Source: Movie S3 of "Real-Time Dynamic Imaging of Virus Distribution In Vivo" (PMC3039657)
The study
The authors couple a near-infrared dye, IR800, to adenovirus serotype 5 particles, inject them into the bloodstream of living, anaesthetised hairless mice, and film where the signal goes. Labelling the particles, rather than using a reporter gene, lets all of them be followed at once after injection.

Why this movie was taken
It is the high-dye condition (100,000 dye molecules per virion in the labelling reaction); other movies show free dye and low-dye virus. One female mouse (6-8 weeks) received 2×10^11 particles in 200 µl through a jugular catheter with its tip in the right atrium, while already in the imaging box. Single greyscale panel, whole animal; brighter means more near-infrared light. Chlorophyll in the chow gives gut autofluorescence. The dark spot in the neck is from the catheter. Exposures were 250 ms, taken every 500 ms for 30 min; the file has only 31 frames, so their spacing is uncertain. No clock or scale bar is visible.

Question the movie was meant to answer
How is the near-infrared signal distributed in the mouse after injection, and how does it change with time?

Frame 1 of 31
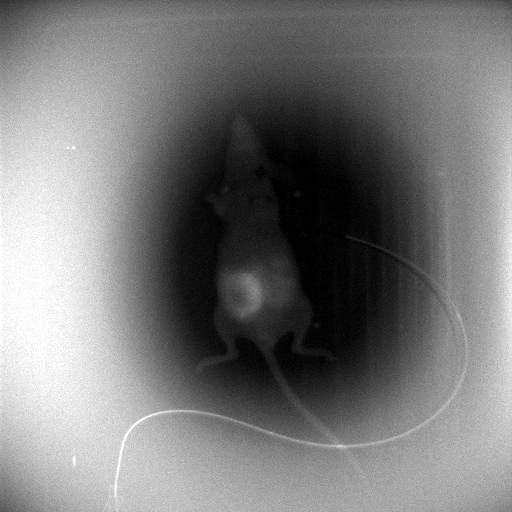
The system is a living mouse's circulation and the cells that filter its blood. Adenovirus released at the right atrium should pass through the right ventricle and lungs, return to the left heart, and spread through the arteries. The liver then receives it through the hepatic artery and, after the gut and spleen, the portal vein. In other mouse studies, Kupffer cells lining the liver sinusoids scavenge Ad5 within minutes, sinusoidal endothelium also takes it up, and coagulation factor X bound to hexon helps virus enter hepatocytes. The experiment asks where heavily labelled particles go and how fast. IR800 reports the dye's location, not infection or gene expression, and such dense labelling could itself change how the capsid is recognised.

The animal appears to be at baseline, before dye has entered the circulation in detectable amounts. The chest and the upper abdomen, where heart, lungs and liver lie, are uniformly dim, and head, limbs and tail show only faint background. The one strong source is a curved structure in the lower abdomen, most likely chlorophyll-laden gut, probably the caecum from its shape and size, with weaker bowel signal beside it. Later liver signal must be judged against this food-derived light; the bright surroundings outside the animal are not virus.

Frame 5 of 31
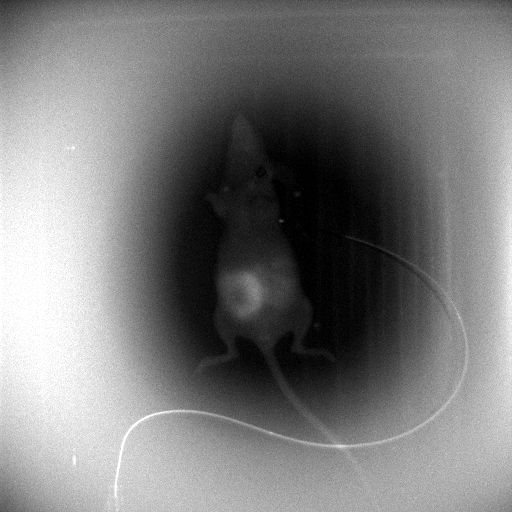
The mouse's circulation is just receiving labelled material. In the latest frame a faint trail of signal runs from the neck, beside the catheter site, toward the midline and into the upper chest. It fits dye moving down the jugular catheter toward the right atrium, with the first of it already reaching the chest. The rise is slight, about 6–8 grey levels along the trail, and was absent in the four frames before. Head, liver and limbs show no comparable rise, and the gut holds its signal with the same curved outline, which supports food autofluorescence rather than dye delivered by blood.

A small, much sharper bright spot also appears at the edge of the chest, close to where the catheter line approaches the body. It is probably IR800-virus inside tubing that was dark until now, since it appears together with the trail. A trace of leaked dye there could look the same. If this is the bolus, the right heart and lungs should brighten first, because blood from the right atrium must cross the pulmonary capillaries before it can reach the liver.

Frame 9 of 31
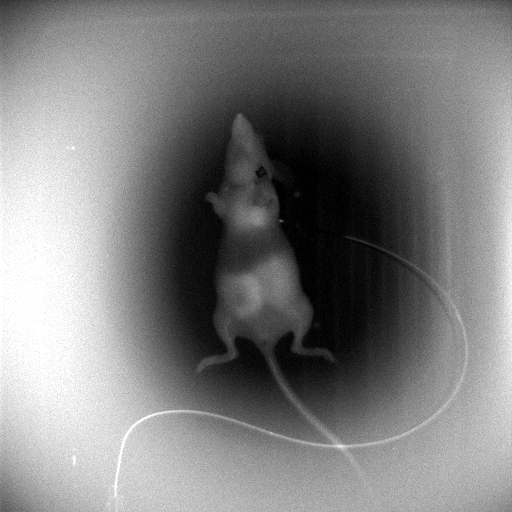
Labelled material has now entered the blood and made its first passes through the mouse, but the liver has not yet taken up much of it. As predicted, the chest brightens first, brightest over a compact spot that is probably the heart, with weaker signal beside it in what are likely the perfused lungs. One frame later the head, the bowel beside the caecum and the hind limbs begin to brighten together, with faint vessel-like lines in the thigh; feet and pelvis lag slightly. Such a body-wide rise, organs in parallel behind the heart, fits arterial delivery of dye still circulating in blood rather than captured by one organ. A lead this short for the heart suggests that these early frames are probably seconds or less apart, because blood crosses a mouse's circulation in seconds.

The band below the chest, where the liver lies, stays conspicuously dim. Most liver blood arrives through the portal vein, after crossing gut and spleen, so late filling is plausible; light absorption by this dense, blood-rich tissue could also hide early signal. The spot at the chest edge has not moved, so it is probably dye retained in or near the catheter, not an advancing front. The signal alone cannot separate intact virus from free dye.

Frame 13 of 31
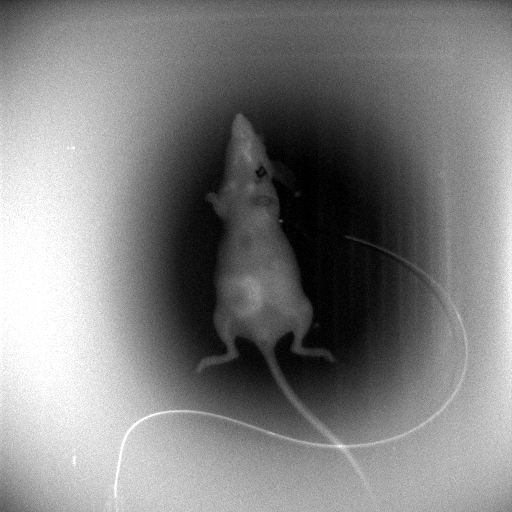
The liver is now gaining labelled material while the blood-rich organs lose it. The heart has passed its peak and dims first. The head, thigh and bowel beside the caecum peak one frame later and then dim by a comparable share, while the feet and pelvis hold their signal. The first sharp drop in the chest is probably the bolus mixing into the rest of the blood, since head and limbs are still rising then. After that, chest, head and bowel fall together while the dark liver band fills progressively, until it nearly matches the rest of the trunk. These later opposite trends fit transfer from blood into tissue better than mixing, probably through Kupffer cell and sinusoidal endothelial capture, though the cells cannot be resolved. The liver's rise also means that absorption alone did not keep it dark earlier.

The liver does not yet outshine the trunk, so much dye probably still circulates or sits in other tissues. A small dark patch persists within the filling liver, possibly the gallbladder, whose bile has not received dye. Small bright spots in the neck and streaks along the head also emerge, perhaps superficial vessels or glands. No bladder-like focus appears, so there is no visible sign of renal clearance of free dye, but this does not prove that the dye remains on virus.

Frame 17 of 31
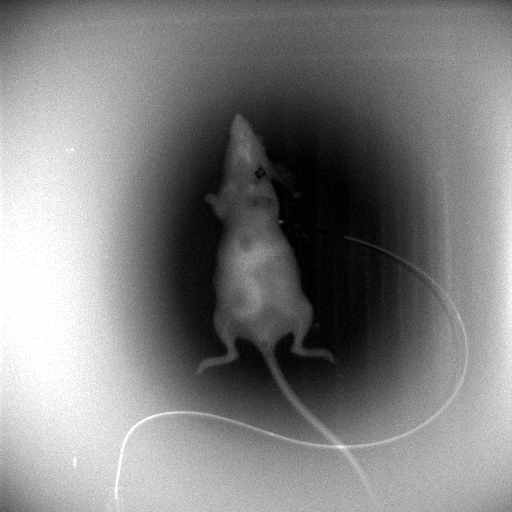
The liver has become the main visible site of accumulation. Its band now rises steadily above the chest and flanks, its oblique lower margin stands out, and it rivals the food-derived caecal light. The caecum barely changes, while chest and head stay level or dim slightly, so the liver is gaining signal selectively. Because the liver now exceeds blood-rich tissues, its signal is better explained by retention than by blood filling. Kupffer cells and sinusoidal endothelium are the probable captors, since both face the blood directly. Dense dye on the capsid may enhance scavenging, but this movie alone cannot show that.

The dark patch now appears as a notch at the liver's chest-side edge rather than inside it. Gallbladder remains possible, but so does neighbouring tissue that does not retain dye. The bright liver nearly joins the caecum, yet no separate signal travels along the bowel, so biliary excretion is not shown. The bladder region also stays dim.

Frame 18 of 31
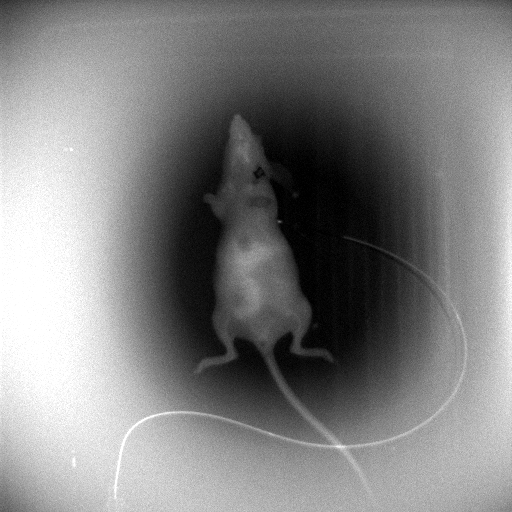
The liver keeps accumulating labelled material, but the change over this single step is small. Its band stands out a little more clearly from the chest and flank, especially where it crosses the midline, while the caecum holds its food-derived signal and the head and chest show no clear change. This continues the selective retention already seen, with no new organ taking over. Uptake probably continues from a shrinking blood pool into sinusoidal macrophages and endothelium, though one step is too short to measure a rate.

The dark notch persists at the liver's chest-side edge, with slightly softer borders. In mice the gallbladder lies near the midline, tucked between the median lobes close to the diaphragm, so this position does not weaken the gallbladder reading as much as I suggested. If it is gallbladder, its bile still carries little detectable dye. The trunk and hind limbs shift slightly sideways in this step, so the softer border and part of the apparent gain on one side of the liver probably come from that movement, not from filling.

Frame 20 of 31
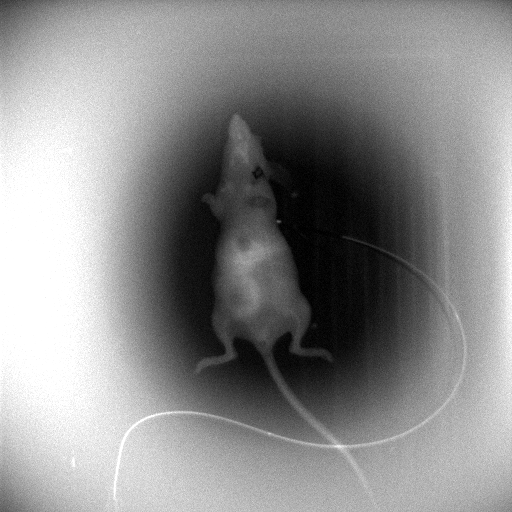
The liver keeps its lead as the main site of retained dye and is still gaining on the rest of the body. Its own brightness rises only a few percent, but the near-infrared lighting changes between these frames: the surroundings at the head end brighten abruptly while the lower trunk, hind limbs and caecum all dim together by about 6–12%. Such a shared drop across unrelated tissues is not biological clearance. Measured against the caecum, the liver goes from about 1.04 to 1.13 times as bright, continuing the earlier trend. The head shows no new focus, so this is still local retention, probably by Kupffer cells and sinusoidal endothelium drawing on a dwindling blood pool. The small visible gain is therefore no evidence that capture is saturating.

The dark spot at the liver's chest-side edge is now rounder and crisper, with brighter liver flanking it. Because light scatters in tissue, a spot this distinct probably lies near the ventral surface, which suits a gallbladder whose bile holds little dye. Neighbouring tissue that does not retain dye, such as the lower heart, remains possible. Neither bowel nor bladder shows new signal suggesting excretion.

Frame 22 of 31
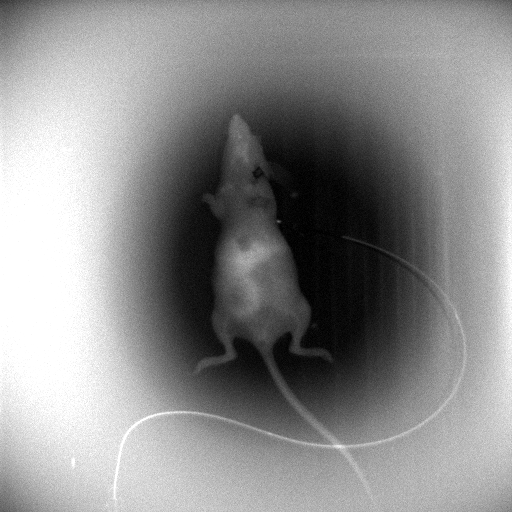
The liver continues to concentrate labelled material while the blood-rich tissues slowly lose it. Its band is about 7% brighter than in the last note, its edges against chest and abdomen are sharper, and signal reaches farther toward both flanks. Meanwhile the chest, head and thigh dim by only a few percent, and the bright streaks along the head, probably superficial vessels, stay nearly as distinct as before. The caecum holds within about 1%, so lighting is now steady and the liver's gain against that reference is real. Capture by Kupffer cells and sinusoidal endothelium has therefore probably not saturated, and some dye was still circulating.

The dark notch now looks like a V opening toward the chest, with bright liver on both sides. That shape favours non-retaining tissue at the heart–diaphragm border more than I allowed, though gallbladder between the median lobes remains possible. No bladder or bowel focus suggests excretion.

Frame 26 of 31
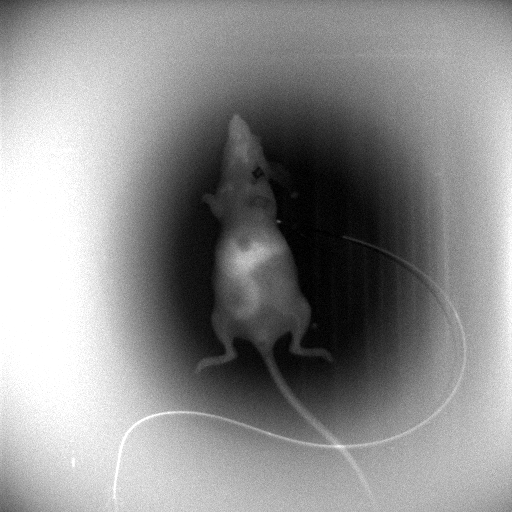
The liver is still gaining signal, and the rise is gradual, with no sudden step. Its whole band, including the arm running toward the flank, brightens and now clearly outshines the caecum. The caecum holds nearly steady while the neck and upper chest dim slightly, so the liver's gain is not just display scaling. These opposite trends fit continued capture from a shrinking blood pool, probably by Kupffer cells and sinusoidal endothelium.

Delivery may not be the only cause. Dye packed this densely on a capsid can quench itself, so capsid breakdown inside liver cells could release brighter dye without more virus arriving. That is a guess the movie cannot test.

The liver's lower margin has sharpened and no new signal extends into the bowel or bladder, so the retained dye shows no visible exit. The V-shaped notch stays dark between brightening liver on both sides, so whatever lies there, heart border or gallbladder, still is not accumulating detectable dye.

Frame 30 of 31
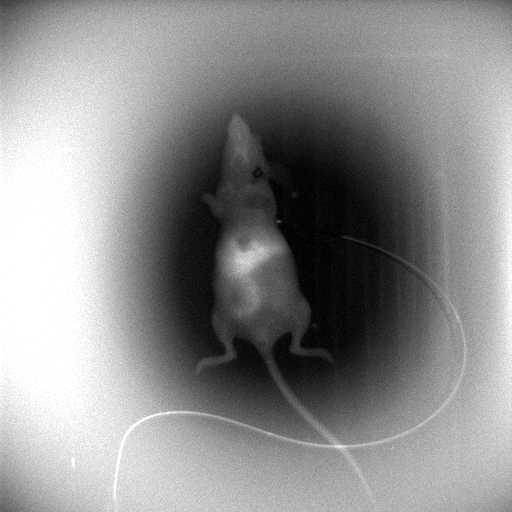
The liver is the dominant store of labelled material and is still gaining. Its core brightens about 10% over these four steps, nearly the same increment per frame as before, and the arm toward the animal's left flank rises with it. Neck and upper chest fade a few percent and the caecum stays level. So there is no clear sign that uptake is levelling off: some dye is probably still reaching the liver from a small remaining blood pool, though unmasking of quenched dye could sustain the rise as well.

The whole band need not be liver. The spleen lies under the left flank and also traps Ad5 in other mouse studies [PMC3267160], so it may add to the outer end of that arm; scattered light prevents separating the two.

The V-shaped notch stays dark relative to its borders. It brightens only in proportion to the liver beside it, as expected if scattered light spills into it, so it behaves as non-retaining tissue or bile. Bowel and bladder still show no outflow, so dye accumulates faster than it leaves. Whether it remains on intact capsids, and whether any hepatocytes are infected, this signal cannot show.

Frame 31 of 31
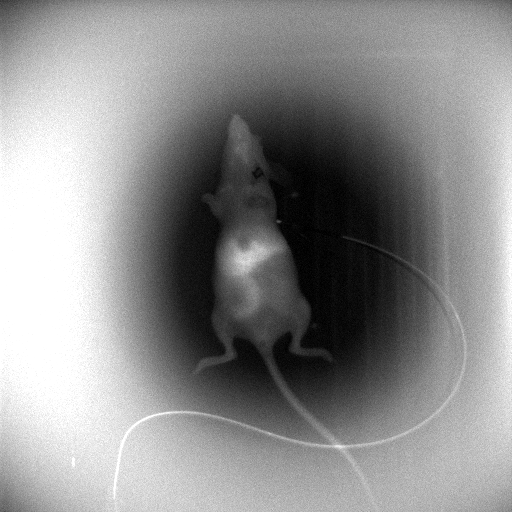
The liver keeps its share of the labelled material over this last step, and the distribution is otherwise unchanged: liver brightest, caecum steady, neck and upper chest dim, no new focus in bowel or bladder. Any gain is only about 1%, close to frame-to-frame noise, yet it still falls on the slow upward trend of the preceding frames. One step this small cannot show whether capture has reached a plateau.

The liver's outline, the V-shaped notch and the forelimb do not move measurably, and the notch keeps its width. It therefore remains a non-retaining region at the liver's chest-side border, with heart–diaphragm tissue and gallbladder both still possible.

Across the movie, dye passes from chest to whole-body circulation and then to sustained liver retention, as expected if sinusoidal Kupffer cells and endothelium clear the particles. Without resolving cells or testing capsid integrity, the movie cannot confirm that mechanism.

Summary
The mouse's circulation spreads labelled adenovirus through the body, and the liver then extracts it from the blood. The frames cannot be placed on a clock. The heart leads the head and limbs by only about one frame, so early frames are probably seconds or less apart and spacing need not be even; I use frame numbers. At frame 1 only the gut is bright, probably from chow chlorophyll. At frame 5 a faint trail runs from the neck catheter into the chest. The heart and probably lungs brighten from frame 6, then head, bowel and limbs together from frame 7, while the liver stays dim. By frame 13 the heart signal has faded and the liver nearly matches the trunk. The liver matches the caecum by frames 17–18, is about 1.4 times as bright by 26 and 1.55 times by 31, as neck and chest fade. These opposite trends fit capture from a shrinking blood pool. Other studies implicate both sinusoidal endothelium, which held about 90% of adenovirus at 1 minute in one [PMC3182912], and Kupffer cells, the main captors in another [PMC9313019]. This movie resolves no cells and cannot show whether the dye remains on intact virus.

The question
Near-infrared signal first follows the blood, from chest to whole body (frames 5–10), then shifts to the liver (10–18), which becomes the dominant store and keeps rising at a nearly constant step per frame to the end (18–31). Lighting changes between frames 18 and 20, but the liver's gain over the caecum continues through it. The fading neck and chest argue that the rise is not display scaling. No bowel or bladder focus suggests excretion.

The free-dye movie sharpens this. There too the upper abdomen starts dark and fills late, but chest signal holds steady and the band ends only about 1.1 times as bright as the chest, against 3 times here. A modest focus appears near the tail base, possibly bladder. Low-dye virus behaves like this movie but far more dimly: its liver region roughly doubles while the chest fades. Late filling alone is therefore not specific to virus; retention with loss from blood is the better sign.

The movie answers the question clearly for dye at whole-organ scale, but only partly for virus. It cannot separate free dye from intact particles, spleen from the liver's left arm, or endothelial from Kupffer uptake. Uncertain frame spacing prevents rate estimates, and one animal gives no measure of variation.

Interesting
1. The liver brightens late, after the heart signal has begun to fade. Slow capture, portal delivery, tissue absorption of early signal, or dye unquenching as capsids break down could each contribute. Free dye shows a similar dark band and late filling, so capsid breakdown is not needed to explain a delay. I am confident of the delay, unsure of the cause. Measuring viral genomes and extracted dye in liver at matched times, with and without Kupffer-cell depletion, would help separate these.

2. Head and limbs remain roughly twice as bright or more at frame 31 as at frame 1, despite liver accumulation; the tail is only slightly brighter. Dye may still circulate, either free or on particles, or may have bound vessel walls or skin. The residual signal is clear; its form is a guess. Fractionating late blood into capsid-bound and free dye, then imaging after perfusion, would test this.

3. A V-shaped region at the liver's chest-side edge stays at about 0.8 of the brightness of the liver beside it, rising only in proportion. It could be the heart–diaphragm border or dye-poor gallbladder. I am moderately sure it does not retain dye. Imaging the exposed organs and measuring dye in bile would identify it.

